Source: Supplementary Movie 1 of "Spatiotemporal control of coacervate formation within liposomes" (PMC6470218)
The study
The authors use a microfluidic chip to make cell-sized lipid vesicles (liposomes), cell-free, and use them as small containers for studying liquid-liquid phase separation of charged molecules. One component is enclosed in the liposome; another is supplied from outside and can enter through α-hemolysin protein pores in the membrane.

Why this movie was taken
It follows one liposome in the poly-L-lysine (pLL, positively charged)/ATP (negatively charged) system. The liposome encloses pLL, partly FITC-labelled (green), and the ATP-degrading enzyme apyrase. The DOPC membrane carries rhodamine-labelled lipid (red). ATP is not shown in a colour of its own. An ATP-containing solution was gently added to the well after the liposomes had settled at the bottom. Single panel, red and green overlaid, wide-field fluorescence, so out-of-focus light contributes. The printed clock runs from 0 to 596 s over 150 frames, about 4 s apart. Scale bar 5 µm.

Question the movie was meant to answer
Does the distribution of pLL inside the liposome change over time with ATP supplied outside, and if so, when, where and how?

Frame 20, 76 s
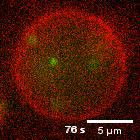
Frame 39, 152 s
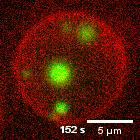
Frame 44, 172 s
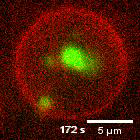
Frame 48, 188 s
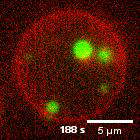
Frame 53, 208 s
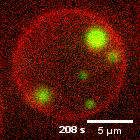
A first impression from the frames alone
A lipid-rich membrane spot seems to precede a pLL droplet and then travel along the bilayer with it. Seen: a small bright rhodamine spot is already on the lower rim at about 32-48 s, before or just as the first pLL foci appear. From about 100 s a pLL droplet sits immediately inside such a spot. In most sampled frames to about 300 s the two move together along the rim, with the lipid spot on the outward side. Known: bilayer-derived lipid lumps or buds can persist after on-chip liposome formation. Inference: a pre-existing lipid defect may have captured or even nucleated a condensate, acting as a mobile anchor on a membrane that pLL otherwise does not wet. Identity of the early spot with the later one is not proven, and projection, bleed-through or an offset between channels could contribute.

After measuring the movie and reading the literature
A droplet travelling with a lipid-bright membrane spot
Inside one artificial cell, one polymer droplet was accompanied in 50 of 56 frames by a lipid-bright spot on the nearby membrane, but a brief earlier spot at about 30 s was lost before the droplet arrived, so the claim that the spot came first is not supported.

The claimed order of events is tested and not supported; the lasting pairing of droplet and spot is real, in one droplet of one liposome.

Frame 9 does show a red maximum on the lower rim, but a green one precedes it by a frame, and between frames 15 and 24 the red arc exceeds threshold in 0 of 10 frames. When the pair appears it is some 50 degrees away. This meets the first reader's own refutation condition, that the early spot disappears before the droplet arrives. It may have left the focal plane, so identity is unproven rather than impossible.

From about 96 to 316 s one pLL droplet stays just inside the lower membrane. With the printed clock and scale bar masked I followed it in all 56 frames from 25 to 80. A red excess on the rim accompanies it in 50 of the 56, never in control windows, and with slow drift removed their motions correlate at 0.73, against at most 0.31 when one track is shifted in time.

How far this is lipid is less certain. Every droplet adds some red to the overlay. Against dimmer rim droplets the tracked one has more red on its outward side, but up to about half of that gap could be bleed-through; against brighter ones the gap appears only about 1.3 um out, with 7 comparison detections. In 8 detections a second green maximum lies on or just beyond the rim, and the authors' Fig. 2b at +52 s shows this doublet without comment. So "rhodamine-rich spot" is only part of the description.

The best explanation, an inference, is a small lipid and pLL remnant on the membrane. The paper reports coacervates left outside and octanol pockets, and Supplementary Fig. 1b shows a droplet next to a pocket; orange debris drifts past in this movie. Optical mixing is the main rival, followed by Rh-PE gathering under a wetting droplet, as published simulations show for charged lipids. When the droplet defocuses in frames 60-62 the red weakens too, which favours these rivals slightly.

Capture or nucleation by a defect is untested and has no support here: droplets appear all through the lumen at once, as the authors say. Their statement about non-adhesion concerns the final droplet, so a stay by a smaller droplet does not contradict it.

None of the 3 other liposome movies shows a lasting pair, by eye only. Without depth information, a single-label control or more liposomes, this is a minor case of a known kind. Supplementary Fig. 6 remained unopened as an image.

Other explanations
1) Bleed-through, wide-field blur and channel timing: about 30%. For: red rises with green even inside the lumen (slope 0.15-0.27); the bright-droplet comparison shows no difference at +6 px; the paper notes channel offset from droplet motion (Fig. 1e legend); red lag correlates -0.59 with the previous step, though noise in green position alone biases this negative. Against: the dimmer matched comparison, the +12 px excess, and the mean channel offset of the brightest droplet (-0.3, +1.2 px), which is too small.
2) The droplet wets the bilayer and gathers Rh-PE at the contact: about 20%. For: the coherent red track begins and ends with the droplet; charged-lipid sorting under lysine-rich coacervates is known in simulations. Against: other rim droplets show less of it, there is sometimes green beyond the rim, and the paper says its final droplet does not adhere.
3) A pre-existing membrane defect captures or nucleates the droplet (the first reader's idea): about 5%. For: a brief spot on the same arc in frames 8-14 (4/7). Against: 0/10 in frames 15-24, green seen before red, return about 50 degrees away. Leaving focus and returning is not excluded.

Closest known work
Nearest opened: PMC6470218 (the source), Supplementary Fig. 1b: a droplet beside an octanol pocket. Left as new: only that here the deposit is small, the liposome has pores, and the pair moves together for minutes (one case). PMC12770480 (opened, passages): poly-Lys/poly-Asp coacervates wet DOPC membranes and sort charged lipid in simulations; no mobile lipid spot. PMC9354246 (opened, passages): coacervates on liposomes range from non-wetting to engulfment, set by lipid and coacervate charge; no lipid lump. Abstract only: PMC4735860 (octanol pockets form and split off), PMC12757988 (poly-lysine condensate wetting and membrane potential). In 4 searches I found no report of a condensate travelling with a lipid deposit.

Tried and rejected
The first tracker locked onto the clock text and scale bar in many frames (60-70 degrees, r about 60), so its numbers (including the 0.96 correlation and averaged patch) were discarded and the work repeated with a text mask. A constant channel offset was tested on the brightest droplet: -0.3, +1.2 px, not outward (-0.9 px), limited by saturation and nearby membrane. Persistence of the red spot while the droplet defocuses was looked at in frames 60-62: z falls 5.3, 2.1, 1.3, which leans toward the red following the droplet's focus but is too few frames. A differently normalised rim test over a wider arc gives isolated red peaks of z about 3.3-3.5 in frames 14 and 16, at 68 and 162 degrees, away from the frame 9 spot.

